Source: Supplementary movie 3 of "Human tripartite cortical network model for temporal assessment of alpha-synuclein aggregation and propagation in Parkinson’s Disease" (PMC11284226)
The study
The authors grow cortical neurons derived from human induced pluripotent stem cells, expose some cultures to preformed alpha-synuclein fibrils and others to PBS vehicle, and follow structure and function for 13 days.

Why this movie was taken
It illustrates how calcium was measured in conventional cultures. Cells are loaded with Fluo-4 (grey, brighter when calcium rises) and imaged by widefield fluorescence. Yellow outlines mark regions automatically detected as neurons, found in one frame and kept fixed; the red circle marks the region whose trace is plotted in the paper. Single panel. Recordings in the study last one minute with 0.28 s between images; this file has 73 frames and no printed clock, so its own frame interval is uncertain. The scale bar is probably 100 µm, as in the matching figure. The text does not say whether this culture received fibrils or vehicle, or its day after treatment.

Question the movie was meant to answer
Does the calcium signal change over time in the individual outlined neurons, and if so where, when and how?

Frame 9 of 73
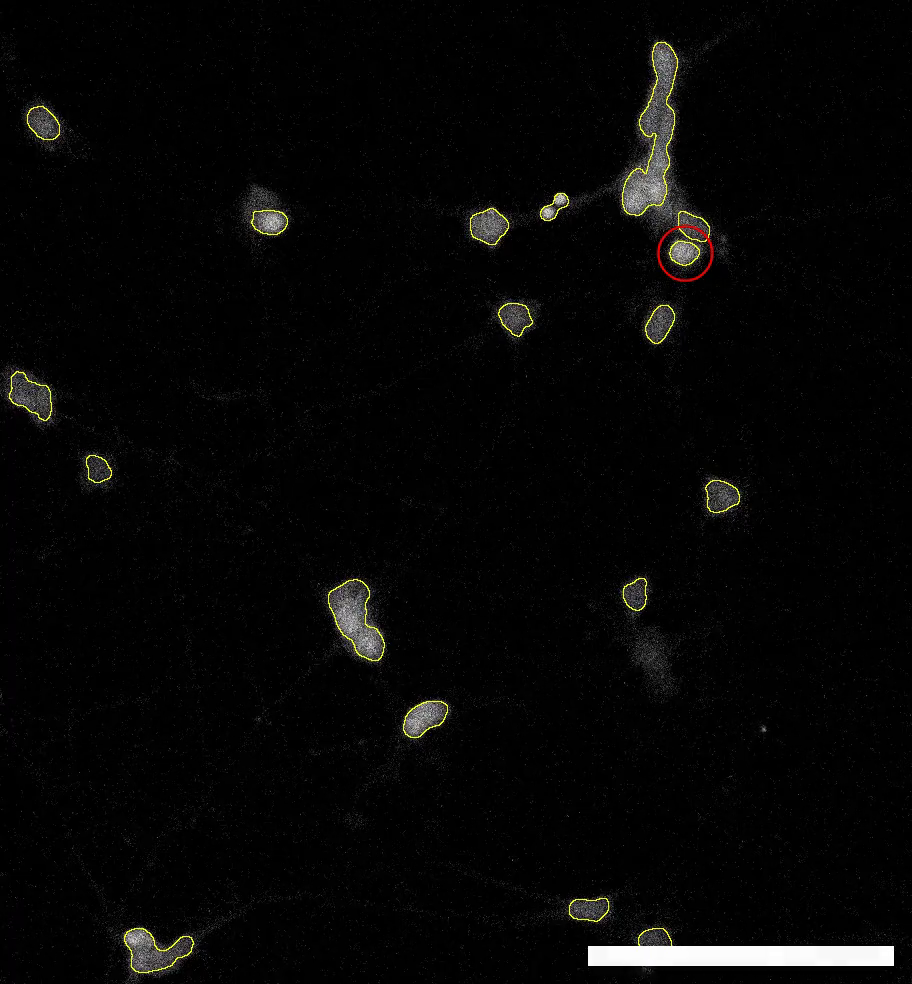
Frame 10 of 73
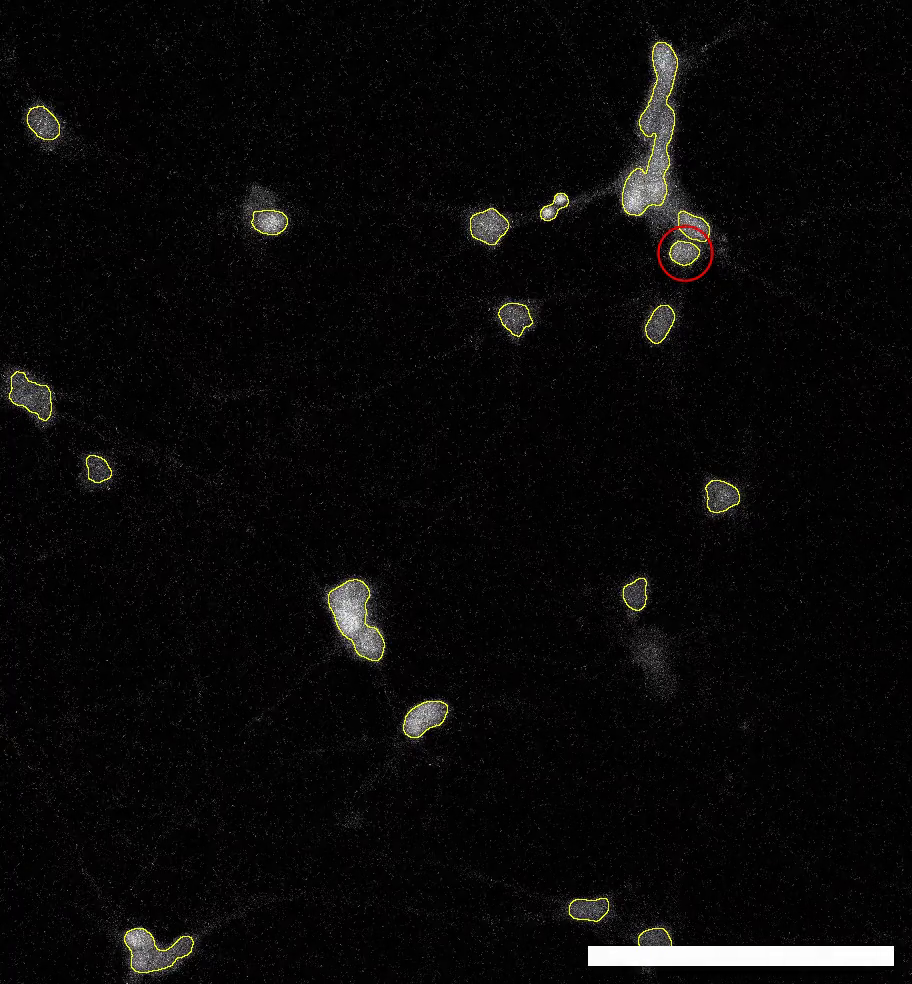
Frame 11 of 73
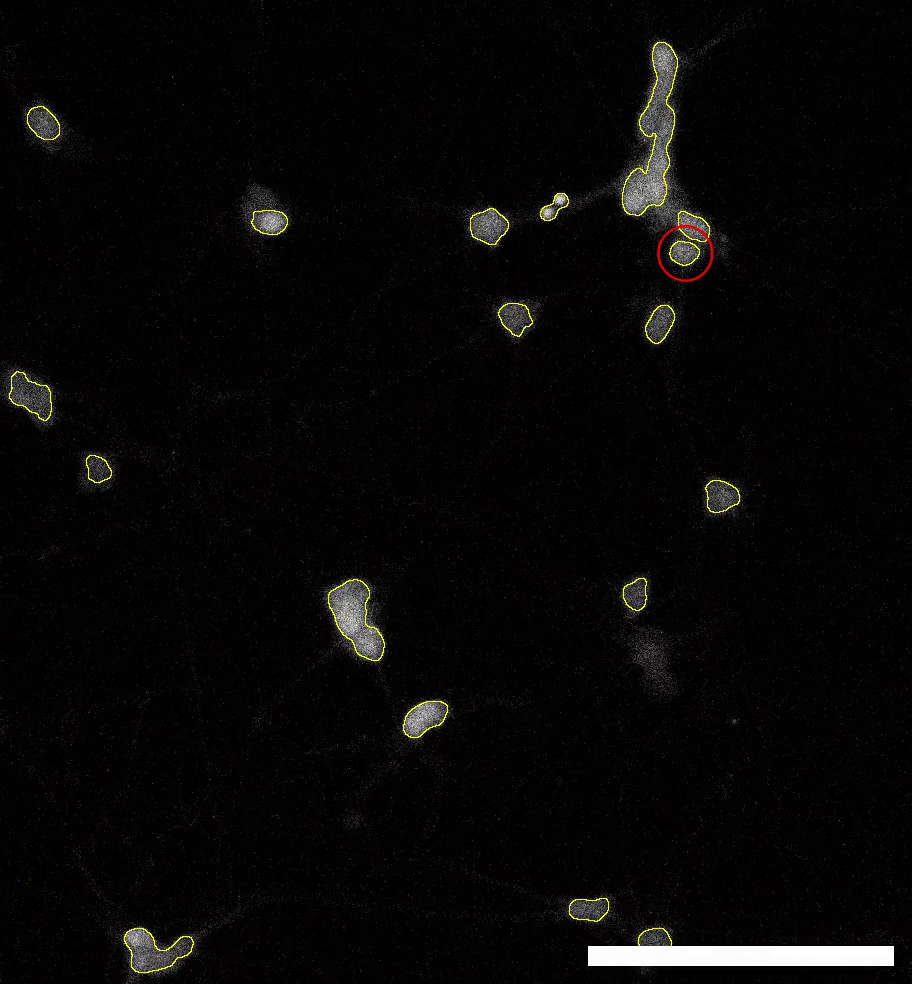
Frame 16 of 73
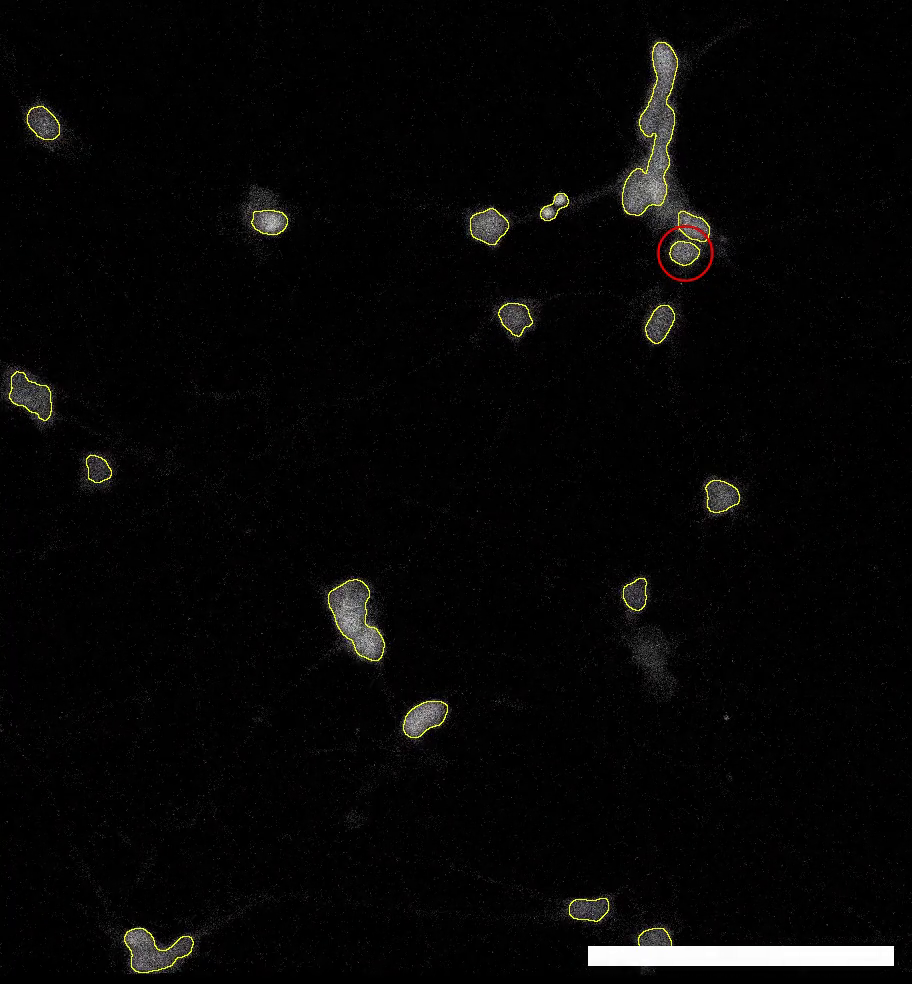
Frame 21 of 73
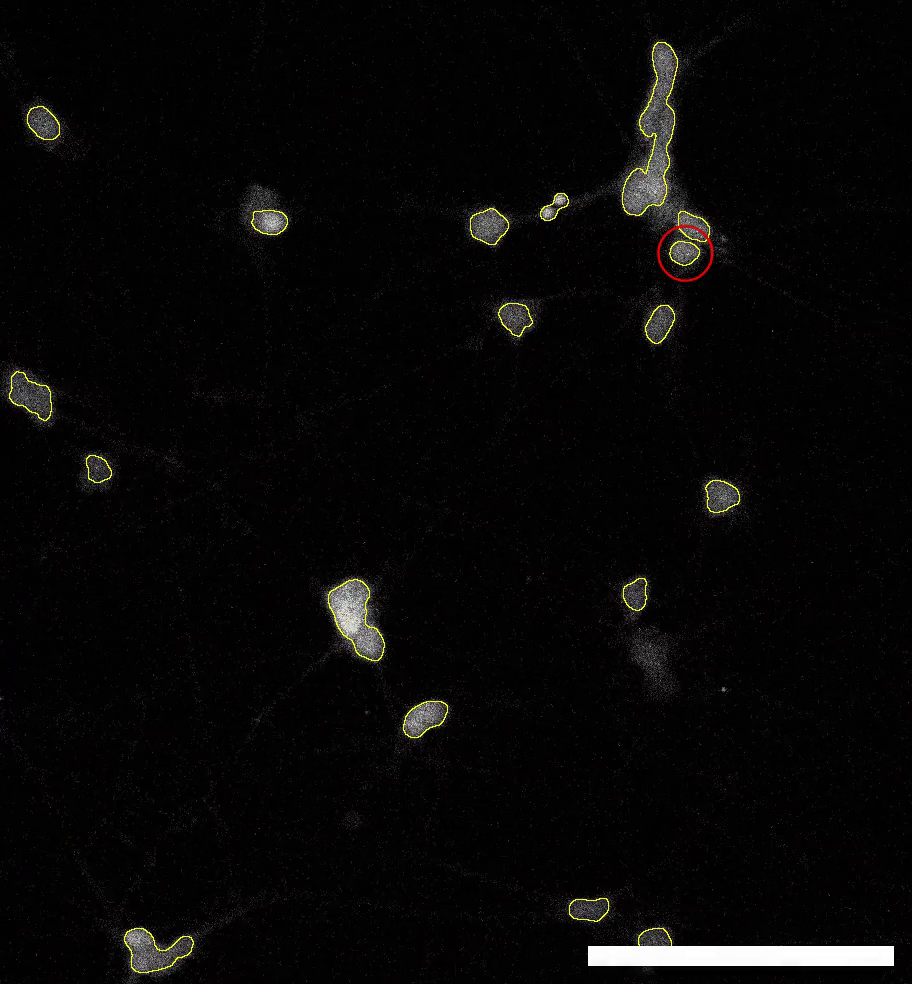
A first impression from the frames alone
The circled neuron's burst intervals lengthen and then shorten smoothly, and the long intervals fall while the touching cell holds its highest calcium. The notes call the bursts irregular. However, the listed onsets (9, 12, 18, 24, 33, 42, 50, 58, 63, 66) give intervals of 3, 6, 6, 9, 9, 8, 8, 5 and 3 frames, which is an ordered sequence and not a scattered one. The long intervals coincide with the touching cell's slow swell, which is highest near 47 and 48. The intervals shorten as that cell clears toward 61, and the largest circled transient begins at 66 as the touching cell falls again. Known: a spike-driven neuron's burst rate can be set by inhibition, a shared modulator or slow adaptation. Inference: the touching cell may restrain the circled one, or both may follow a slow common influence with opposite sign. Against this, the touching cell also rises at 62 to 65 while the circled neuron fires at 63, an earlier circled peak near frame 2 fits the sequence less well, and two slow curves from one short recording can correlate by chance.

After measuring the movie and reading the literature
Neuron's tidy burst spacing lacks a shown cause
One human neuron flashes calcium at all ten listed moments, but the tidy lengthening and shortening of its gaps breaks at the start of the movie, may be chance, and shows no demonstrable link to the calcium level of the cell touching it.

The tests that would settle this could not be run: a full-rate trace for the whole minute, longer recordings, a second calcium movie, an inhibitory blocker or cell typing. What follows concerns one neuron and one neighbour.

The circled neuron does burst. All ten listed onsets are present, with rises of 31 to 72 grey levels, also in the part of the cell farthest from its neighbour. Figure 5a plots its last four bursts. Their gaps of 6.75, 3.77 and 2.07 seconds match the movie's 8, 5 and 3 frames at about 0.8 seconds per frame, so the file is about the whole minute at roughly every third image. The final shortening is thus real and already printed.

Whether the whole series is ordered is less clear. The nine intervals, 3, 6, 6, 9, 9, 8, 8, 5, 3, rise and fall once, which shuffling rarely gives (p=0.0018). But a transient is already under way at frame 1. It adds a gap of at least seven or eight frames before the shortest gap, and the smooth-curve fit is no longer significant (p=0.20). Timing the peaks instead of the onsets breaks the single peak too (run of six, p=0.17), and one-frame timing error keeps it in only 21% of draws. Against this reading, nine ordered gaps out of ten remain uncommon (p=0.007 to 0.013), although every such test was chosen after the pattern was seen.

The neighbour's swell is real, with a maximum near frames 46 to 48. Its link to gap length is not shown: rho 0.33, p about 0.35. Removing slow drift raises rho to 0.63 and 0.73 in two masks, still not significant (p=0.18 and 0.11). The long first gap falls when the neighbour is lowest. The best alignment, rho 0.95, has the neighbour following by eight frames, opposite to restraint, and was picked from nine lags without a null. One of 15 other regions gives rho -0.88, which weakens when the first gap is counted. Strong simulated coupling was detected in 60 to 100% of runs, so weak coupling remains possible.

I favour irregular bursting that looked orderly by chance (62%), with slow modulation inside the cell as main rival (29%). Theory already allows slow stochastic adaptation to make adjacent intervals alike (PMC3002986); cortical cultures show adaptation over seconds (PMC3795681); inhibition alters calcium event rates in human cultures (PMC5460818). GAD67 is present in these cultures, but this neighbour is untyped. No mechanism has been tested.

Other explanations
(1) Slow modulation within the circled cell (adaptation, drifting excitability), about 29%. For: the single-peaked run, and the last three shortening gaps in the authors' denser trace. Against: weak lag-1 correlation, the abrupt 8-to-3 step at the start. Pre-burst baseline against previous interval (rho -0.89) is expected from slow dye decay and decides nothing.
(2) Neighbour restrains the circled cell, about 3%. For: rho 0.63-0.73 after detrending. Against: not significant (p 0.11-0.18); the long first gap falls when the neighbour is lowest; burst at 63 while it rises; best lag has the neighbour following; no burst-locked change beyond about 1.7 null SD. Strong simulated coupling was detected in 60-100% of runs (4% without coupling); weak coupling cannot be excluded.
(3) Common slow influence of opposite sign, about 5%. For: region 15 has rho -0.88, phase-randomised two-sided p=0.019, but it is 1 of 15 other regions tested and falls to -0.66, p=0.14 with the first interval. Against: the other 14 lie between -0.45 and +0.19.
(4) Display artefact as source of the bursts, about 1%: single-frame brightenings at 10, 62 and 69 (1.03-1.19x in 8 regions) match 0 of 10 onsets. Sparse sampling may merge bursts: 24-25 and 66-67 are two-frame rises or plateaus and the last figure transient has a stepped rise.

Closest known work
Nearest: PMC3002986 (opened in part): model theory that slow stochastic adaptation makes neighbouring spike intervals positively correlated; same kind of interval order, but single spikes in a model and no neighbour.
PMC11284226 (source, opened): same neuron, last four bursts plotted; no order or neighbour relation.
PMC3795681 (opened in part): network-spike intervals in cortical cultures with GABA-A blocked, explained by facilitation, depression and adaptation (2-8 s, CV about 0.5); similar time scale but whole-network events.
PMC5460818 (opened in part): hPSC cortical neurons; bicuculline raised calcium event frequency in some cells and lowered it in others; no interval order.
PMC8428727 and PMC2798084: search results only, not opened.
Left as new: nothing established; one nine-interval series in one neuron.

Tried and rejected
Automatic mask lost the touching cell because the red ring bisects it; two hand-drawn masks were used. Raw and difference correlations between the cells are weak (r -0.13 and -0.17, p 0.29 and 0.15). Burst amplitude does not predict the next interval (rho 0.33, p 0.38) or follow the previous one (rho -0.07). The rho 0.95 lag result was set aside: chosen from nine lags, wrapped around the ends, no null run. My earlier remark that region 15 lies at the scale bar was wrong and is withdrawn.

